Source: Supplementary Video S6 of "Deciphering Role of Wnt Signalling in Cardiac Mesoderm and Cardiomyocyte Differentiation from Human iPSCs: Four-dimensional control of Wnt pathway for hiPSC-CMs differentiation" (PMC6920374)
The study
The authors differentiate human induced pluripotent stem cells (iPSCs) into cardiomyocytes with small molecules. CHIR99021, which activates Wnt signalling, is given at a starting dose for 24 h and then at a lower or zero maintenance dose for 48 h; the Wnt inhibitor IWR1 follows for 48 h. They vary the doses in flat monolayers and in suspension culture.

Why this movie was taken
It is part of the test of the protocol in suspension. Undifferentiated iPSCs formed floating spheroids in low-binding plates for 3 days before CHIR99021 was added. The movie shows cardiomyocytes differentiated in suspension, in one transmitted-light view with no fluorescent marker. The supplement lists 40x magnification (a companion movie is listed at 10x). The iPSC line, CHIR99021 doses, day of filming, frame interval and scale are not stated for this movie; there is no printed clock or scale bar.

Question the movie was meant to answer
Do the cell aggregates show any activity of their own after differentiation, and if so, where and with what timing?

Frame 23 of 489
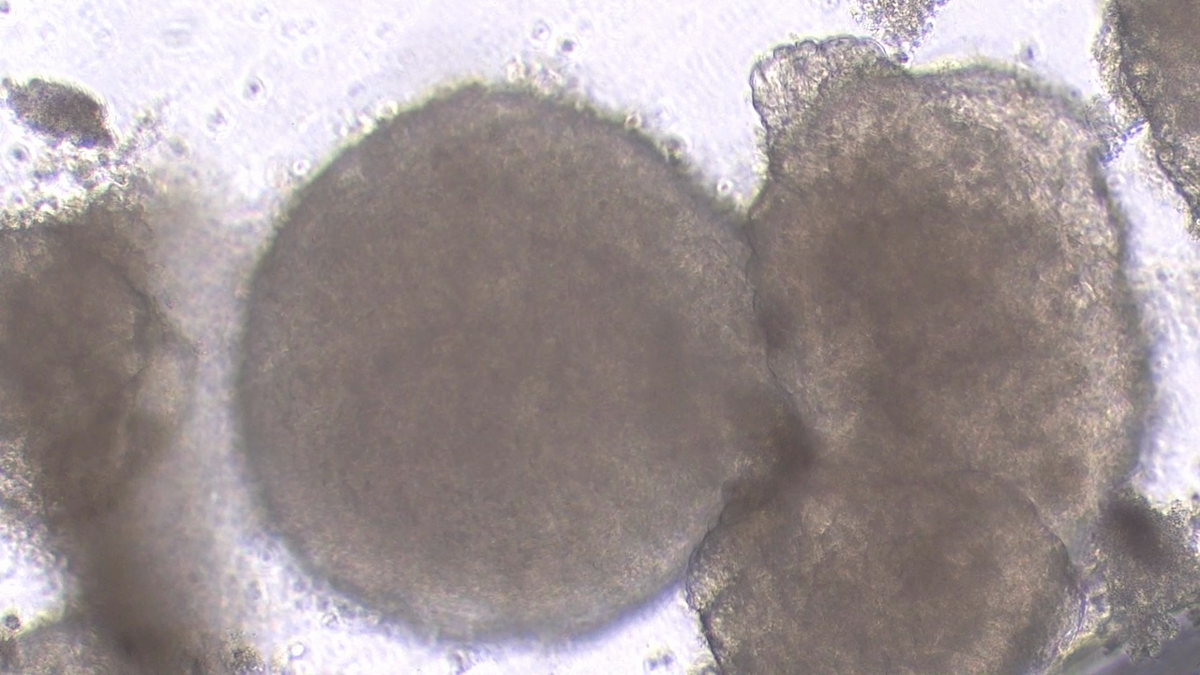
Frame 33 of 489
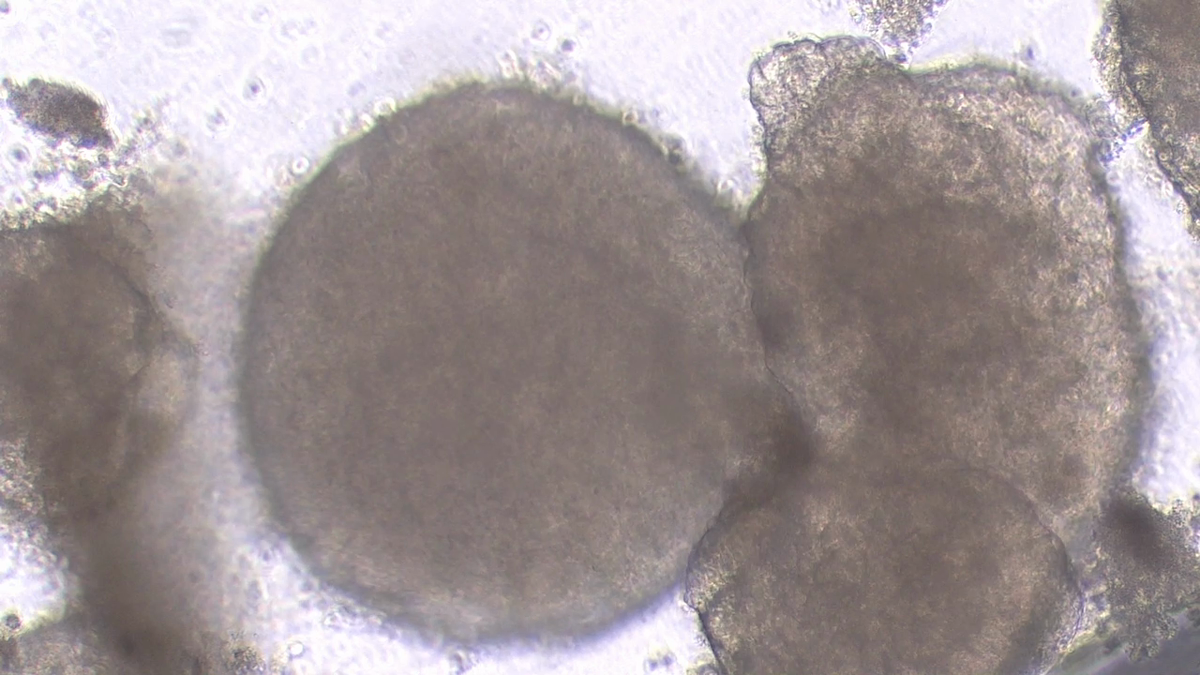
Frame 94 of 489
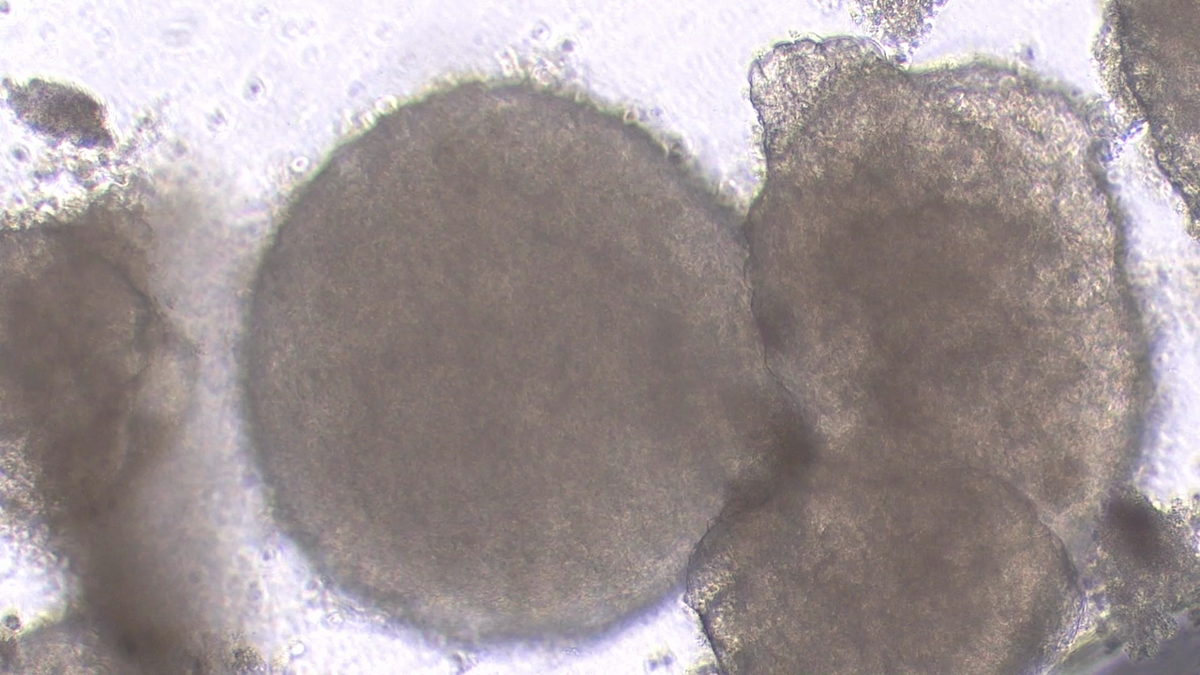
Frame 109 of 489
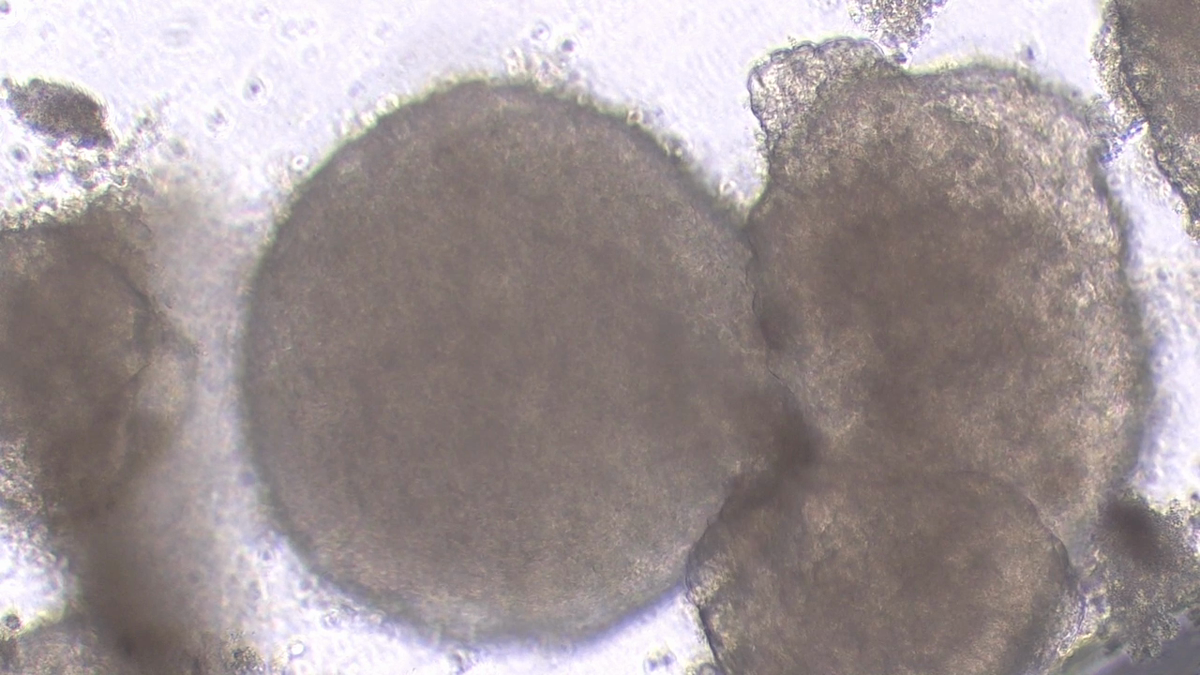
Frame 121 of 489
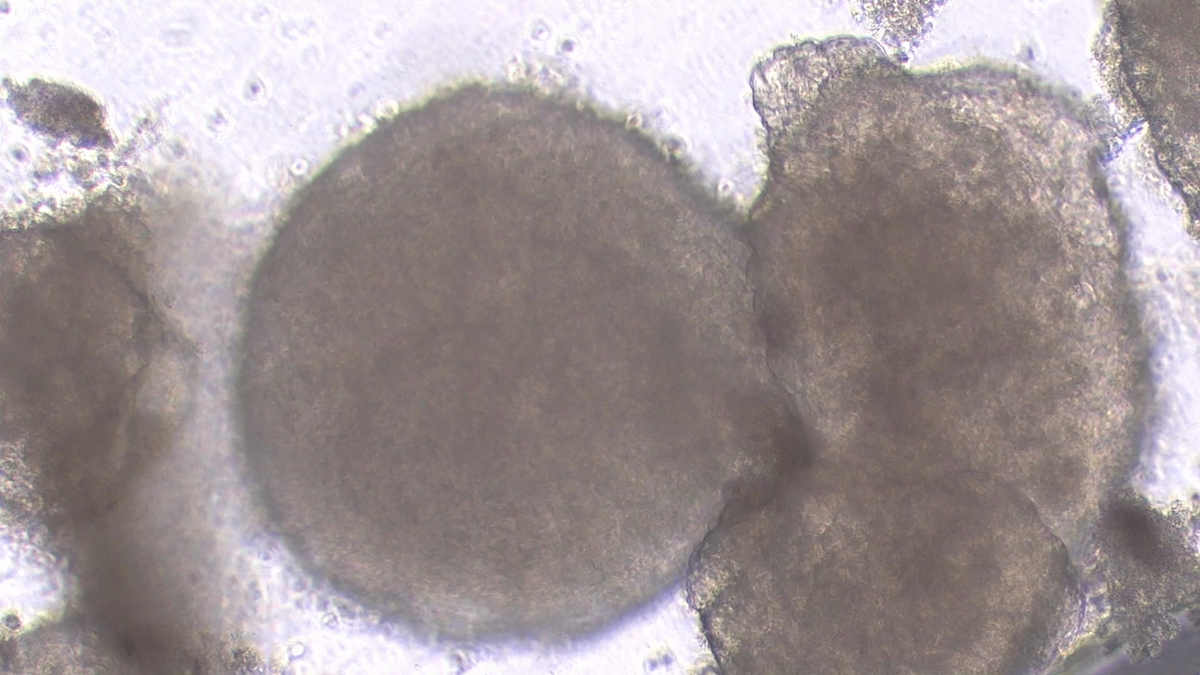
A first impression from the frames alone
The pause in the lobed aggregate's two-step release coincides with the round spheroid's peak in all five cycles. Seen: the bud and upper margin spring up at about 21-26, 121-125, 222-226, 320-325 and 422-426, pause, then finish the release by about 33, 133, 231, 333 and 435. The spheroid's flank peaks at about 26, 126, 227, 326 and 427, so each pause falls on the spheroid's peak and the second step accompanies its recovery. Established: contracting tissues joined at an adhesive contact load each other, and a late contraction in one can slow the other's relaxation. Inference: the lobed tissue may be relaxing against a late-contracting partner, a form of mechanical dyssynchrony. Alternatively, two cell groups inside the lobed aggregate may relax in turn and happen to fit the spheroid's timing.

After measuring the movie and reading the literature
Heart-cell clump swings back before it relaxes
In five of five beats of one pair of lab-grown human heart-cell clumps, the lobed clump returns in two steps, but its main sideways shortening is not released in the first step; it is released in the second, when the round clump touching it also relaxes.

What cannot be tested comes first. This is one pair of clumps in one movie, filmed for five nearly identical beats, without voltage, calcium or separation of the pair. Timing alone cannot show that one clump acts on the other.

The observation stands in five of five beats. The lobed clump's sideways return is fastest at frames 23, 121, 222, 323 and 425, pauses at 27, 126, 227, 328 and 428, then finishes fastest at 31, 132, 230, 331 and 432. The spheroid's left flank peaks at 26, 125, 226, 326 and 427. Patch tracking repeats it. Debris lacks it. The notch is mainly sideways; the bud's vertical return is smooth. The flank 'peak' is an outward bulge while the spheroid shortens vertically.

The interpretation is only partly supported. It assumes that the lobed tissue begins relaxing and is held up. Yet in five of five beats step 1 completes 78-82% of the sideways return without releasing the main horizontal shortening; independent patches show slightly more shortening at its end. That shortening is released in step 2, close to the spheroid's own relaxation. Both bodies rotate back during step 1, and in the four beats that could be read, most of the flank's last outward travel is movement of the whole spheroid. Part of the coincidence is therefore a shared swing.

The swing is not rigid, and this counts against my first reading. The bud-to-contact strip shortens early, recovers by about cycle frame 22 and then exceeds its rest length by 0.4-0.7% at the pause, in five of five beats and both trackers. Upper-margin gauges disagree: one recovers 12-36% in step 1, three shorten further. Overstretch and re-shortening may be passive loading by tissue that contracts late. Whether that tissue is the spheroid or a late part of the lobed clump is unknown.

I favour regions of different timing plus a shared swing, at about 55%. The lobed clump's shortening starts 4-5 frames before the spheroid's elongation in four of four measurable beats, which fits activation crossing the pair, but it was not measured electrically.

The source paper reports only spontaneous beating; Figure 5 and Supplemental Figure 5 plot no motion. Film S5 is too coarse to repeat the test. The nearest paper opened describes spheroid pairs synchronised by plate compression; double-peaked motion and rebound stretch are known in dyssynchronous ventricles. What remains new is small: a strain breakdown of one free touching pair, and a caution that edge displacement is not relaxation.

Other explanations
1) First reader: the spheroid, contracting late, loads and slows the lobed tissue. For: timing 5 of 5; bud-to-contact overstretch, margin re-shortening and the small rebound at the pause (5 of 5) fit passive loading by something that contracts late. Against: the main horizontal shortening does not start to recover before the pause (5 of 5), so there is little relaxation to interrupt, and the lobe edge near the contact at y=150 does not rebound (average beat). About 20% as the main cause; some contribution about 45%. 2) Two or more cell groups inside the lobed aggregate relax in turn, with no help from the spheroid: the loading could equally come from the lobe's own late region. Included in the best explanation; about 30% as sufficient alone. One travelling activation could set both timings: lobed shortening passes threshold 4-5 frames before spheroid elongation in 4 of 4 measurable beats, but spheroid rotation, which may be passive, begins within 0-1 frame. 3) A neighbour or anchor outside the view moves the pair: not excluded, about 12%. 4) Codec, drift or focus artefact: under 3%.

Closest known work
Nearest opened: PMC8313529: pairs of hiPSC-cardiomyocyte spheroids, not touching each other, beat in step when squeezed between plates, with irregular <40 ms arrests of velocity in contraction. Same: paired aggregates interacting, velocity imaging. Differs: plates, no contact, not in every relaxation. PMC5929561 (opened): fused cardiac spheroids conduct action potentials, with a step delay across a fibroblast block; no relaxation strain. PMC10716988 (opened): early-activated ventricular wall shows double-peaked shortening and rebound stretch when other wall is late; same principle, in pressurised chambers. PMC7511828: search opening only. Left as new: a repeatable two-step return in one free touching pair, with the strain breakdown. Seven searches found no direct description.

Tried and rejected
Step 1 as a purely rigid swing: rejected after per-beat gauges showed local shape change. Upper margin as a simple two-step release: the gauges disagree in direction. Codec refresh as cause. Beat-to-beat jitter as a causal test: about 1 frame, uninformative. Simple adhesive drag to the left. Local divergence maps too noisy. S5 as replicate: too coarse. Failed scripts replaced. The fifth beat of the flank breakdown was cut off in the output and is not counted.

